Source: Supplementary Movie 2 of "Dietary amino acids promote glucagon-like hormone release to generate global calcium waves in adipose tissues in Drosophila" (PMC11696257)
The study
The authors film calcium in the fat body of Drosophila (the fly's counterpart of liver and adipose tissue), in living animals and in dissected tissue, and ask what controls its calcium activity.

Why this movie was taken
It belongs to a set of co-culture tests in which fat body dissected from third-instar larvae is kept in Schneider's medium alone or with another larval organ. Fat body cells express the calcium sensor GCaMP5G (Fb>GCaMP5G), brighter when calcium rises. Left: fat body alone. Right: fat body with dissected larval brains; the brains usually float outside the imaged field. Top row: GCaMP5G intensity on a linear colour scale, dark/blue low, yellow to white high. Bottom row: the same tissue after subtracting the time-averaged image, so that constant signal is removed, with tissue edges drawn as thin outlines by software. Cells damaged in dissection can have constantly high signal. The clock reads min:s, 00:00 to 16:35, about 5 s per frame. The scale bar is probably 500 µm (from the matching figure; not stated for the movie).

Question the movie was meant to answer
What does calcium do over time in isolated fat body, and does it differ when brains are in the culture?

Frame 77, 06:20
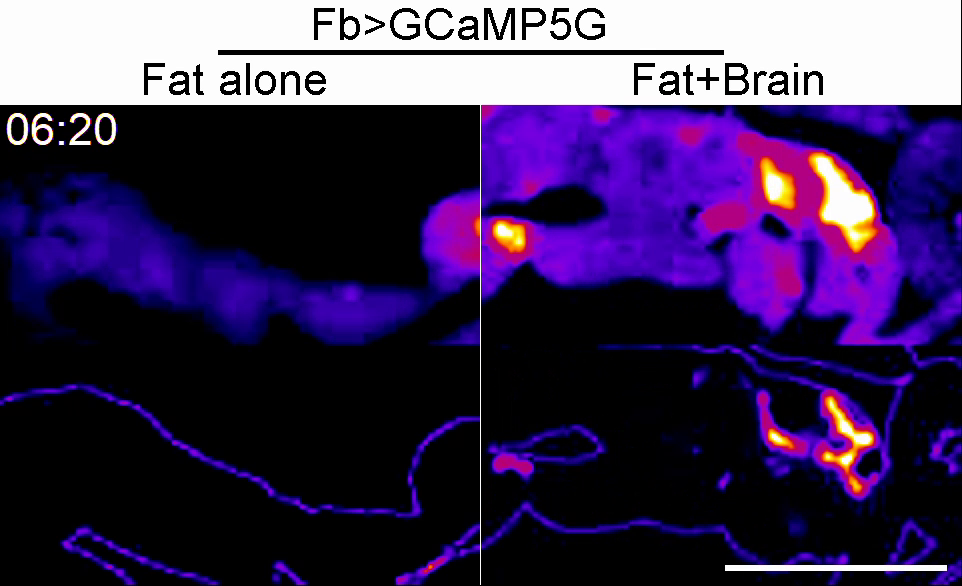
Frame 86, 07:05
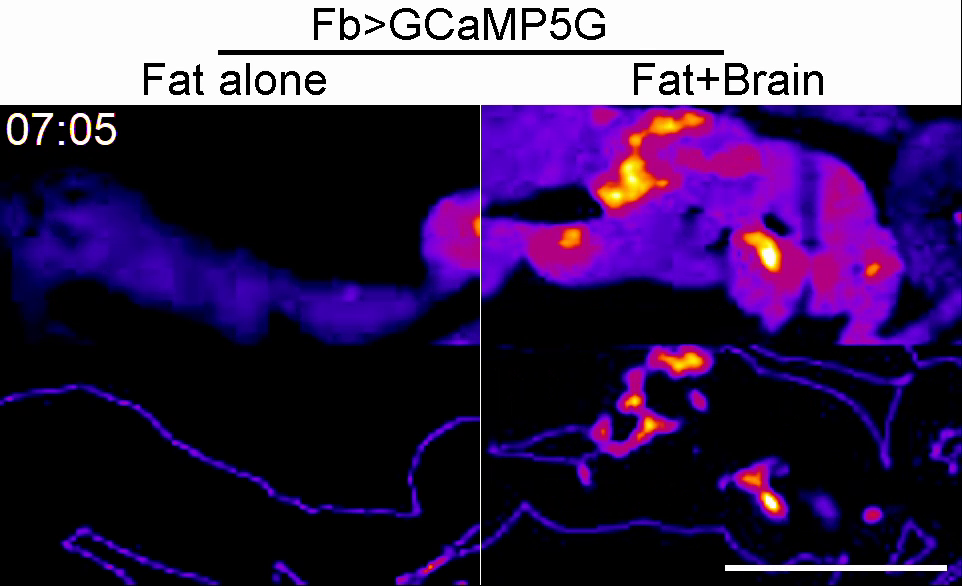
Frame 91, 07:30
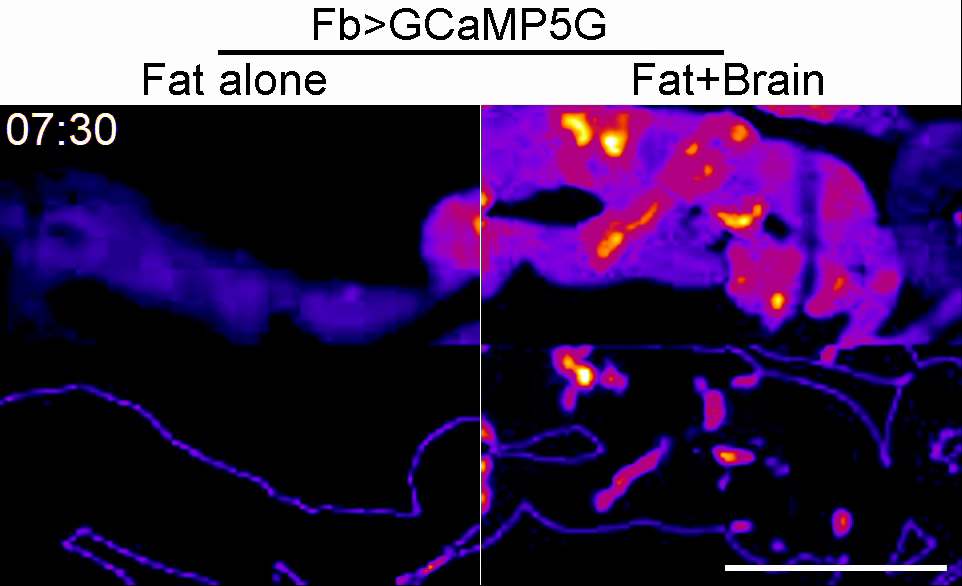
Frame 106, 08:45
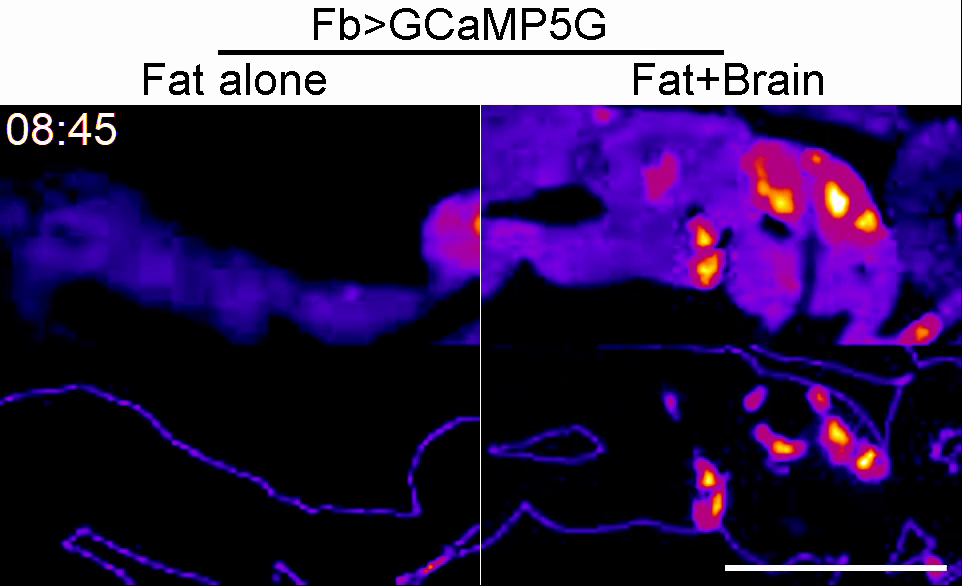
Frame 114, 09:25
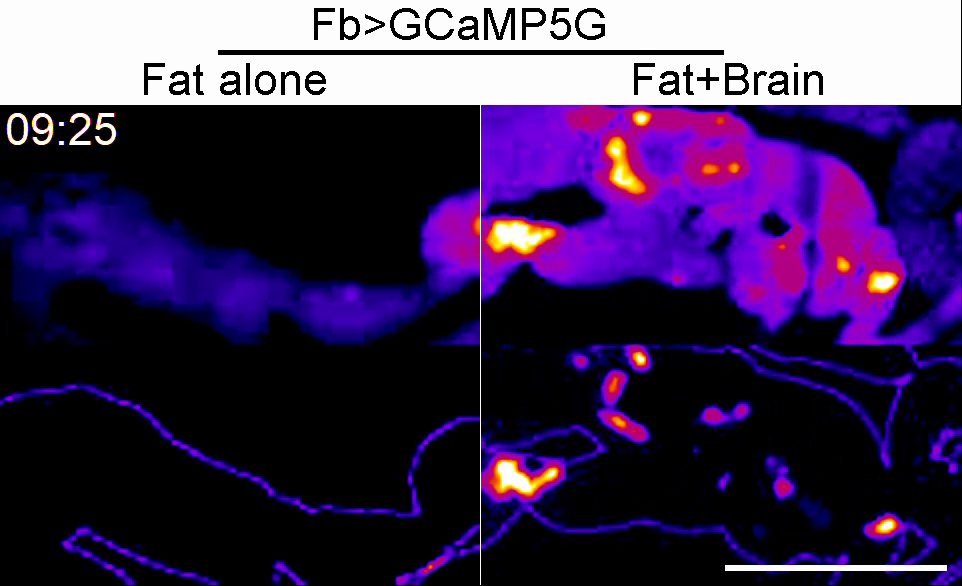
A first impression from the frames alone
Two start sites in one connected sheet keep different periods and drift steadily through each other's phase. Seen: using the start times already noted, the inner-lobe site leads the nearest sheet start by about 50 s (05:50/06:40), 30 s (08:15/08:45) and 10 s (10:45/10:55), then follows it by about 25 s (13:05/12:40) and 45 s (15:20/14:35). That is a near-monotonic slip of roughly 20-35 s per cycle and 95 s in total, larger than the 5-10 s uncertainty of each start. Mean intervals are about 120 s for the sheet and 142 s for the lobe. Established: in a well-coupled excitable medium the faster source normally entrains or suppresses slower ones. Inference: these look like two local oscillators that visible waves fail to lock, perhaps because coupling near the gap and fold is weak. The drift also argues against pulsed brain secretion timing the starts, because common pulses should hold the phase. The most extensive firing (11:15) falls when the two nearly coincide. Caveat: only five lobe starts, and the sheet starts near 06:40 and 08:45 followed lingering remnants.

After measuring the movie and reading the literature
Neighbouring fat patches pulse at different rates
In one piece of fly fat tissue cultured with brains, two touching regions sent out calcium waves about every 120 and 140 seconds, so their timing slid past each other, although a few waves did cross between them.

What speaks against the first reader comes first. This is one explant with seven lobe beats; no second movie replicates it. Of those seven beats, two follow sheet waves that cross into the lobe (frames 37-47 and 182-186), including the reader's last 'start'. The smooth five-step drift also depends on ignoring a weak sheet wave at frame 73, and the sheet rise near 06:40 is largely an invasion from the left.

The main observation still holds. The upper sheet fired about every 121 s and the inner lobe about every 140 s. The phase slip was positive in 6 of 6 steps and added up to about one relative cycle, though unevenly. The fat-alone panel was nearly flat. A map shows other adjoining rates, near 126 and 159 s, so this is a patchwork and not a pair.

The reader blamed weak coupling. I scored waves at the border along four rows. Full crossings came from only three beats, two into the lobe and one into the sheet. In these nine row-events the receiving side had rested 117-142 s (214 s in one). Of 33 blocked row-events with known rest, collisions aside, 32 had rested 30-109 s; one, at 133 s, goes against the rule. Rows are not independent, some blocked waves never headed for the border, and crossings happen near a full period, when the receiving side might have fired anyway. Recovery gating is therefore the favoured inference and not a demonstration. Uneven conduction along the border is possible, because the wave at frame 37 passed on lower rows only. Driven, beat-dropping behaviour is also possible: two lobe starts follow blocked fronts by about 50-60 s. Four of seven lobe beats have no visible crossing trigger; one is of unknown origin. Cutting or pacing the border would decide, and cannot be done on this film.

A common pulse from the brains is unlikely with several rates in one dish, and the paper shows repeated peaks with added AKH alone (Fig. 2B).

The paper already states that local waves have multiple independent pacemakers, and its authors told reviewers that regions differ in phase. Its Figs 1, 2, 3, 5 and Supplementary Figs 1, 3, 6, 7 contain no regional period map or phase plot. Frequency plateaus with dropped waves are long known in gut pacemaker networks, and regional rates in fly discs. What is left as new is a set of measurements on one explant: ordinary in kind, modest in interest.

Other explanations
(a) Weak coupling or a gap at the border, as the reader proposed (about 20% as main cause). For: fronts stop at the same place; the frame 37 wave passes on lower rows and not on upper ones, so conduction may differ along the border. Against: strict passes both ways in 3 beats.
(b) Lobe driven by the sheet with dropped beats, Wenckebach-like (about 20%). For: 2 of 7 lobe beats are sheet arrivals, and lobe starts at 72 and 101 follow blocked fronts by about 50-60 s. Against: starts at 131 and 159 have no arriving front beforehand.
(c) Pulsed brain secretion timing all starts (under 5%). Against: rates of 121, 126, 140 and 159 s in one dish. Brain-conditioned medium and added AKH (Fig. 2B) drive repeated peaks without brains present. AKH was not measured in this dish.
(d) Artefact of display, drift or saturation (under 5%): regular clock, flat control panel, half-rise timing.

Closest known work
Nearest: PMC11696257 (source, opened): independent pacemakers and region-specific phase are stated. Left as new: measured regional periods, the slip, and pass/block counts in one explant.
PMC4740389 (opened): gut pacemaker network with frequency plateaus, steps and dropped waves, explained by local decoupling or frequency difference. Same kind of behaviour; other organ, near one-dimensional, far better characterised.
PMC5317010 (opened): wing disc waves, repeated local origins, proposed refractory period, pouch 5.1 and hinge 3.3 waves per hour; fat body oscillation in vivo. The hinge does not start its own waves.
PMC9450890 (opened): midgut cell types paced independently; different cell types, not regions.
PMC5226819 (abstract only): model of gap junctions harmonising cells of different sensitivity.

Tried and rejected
A clean monotonic slip: rejected, depends on pairing. Five independent lobe starts: rejected, one is an arrival; over the film 2 of 7 are. Fixed lobe start site: rejected for beats 1 and 2. Common brain pulse: rejected by several rates. My own earlier statements corrected: frame 37 is blocked on upper rows only; frame 101 is not a crossing. Replication in other movies: too few beats. The idea that coincidence gives the largest firing rests on one event (frames 135-137) and was not tested.

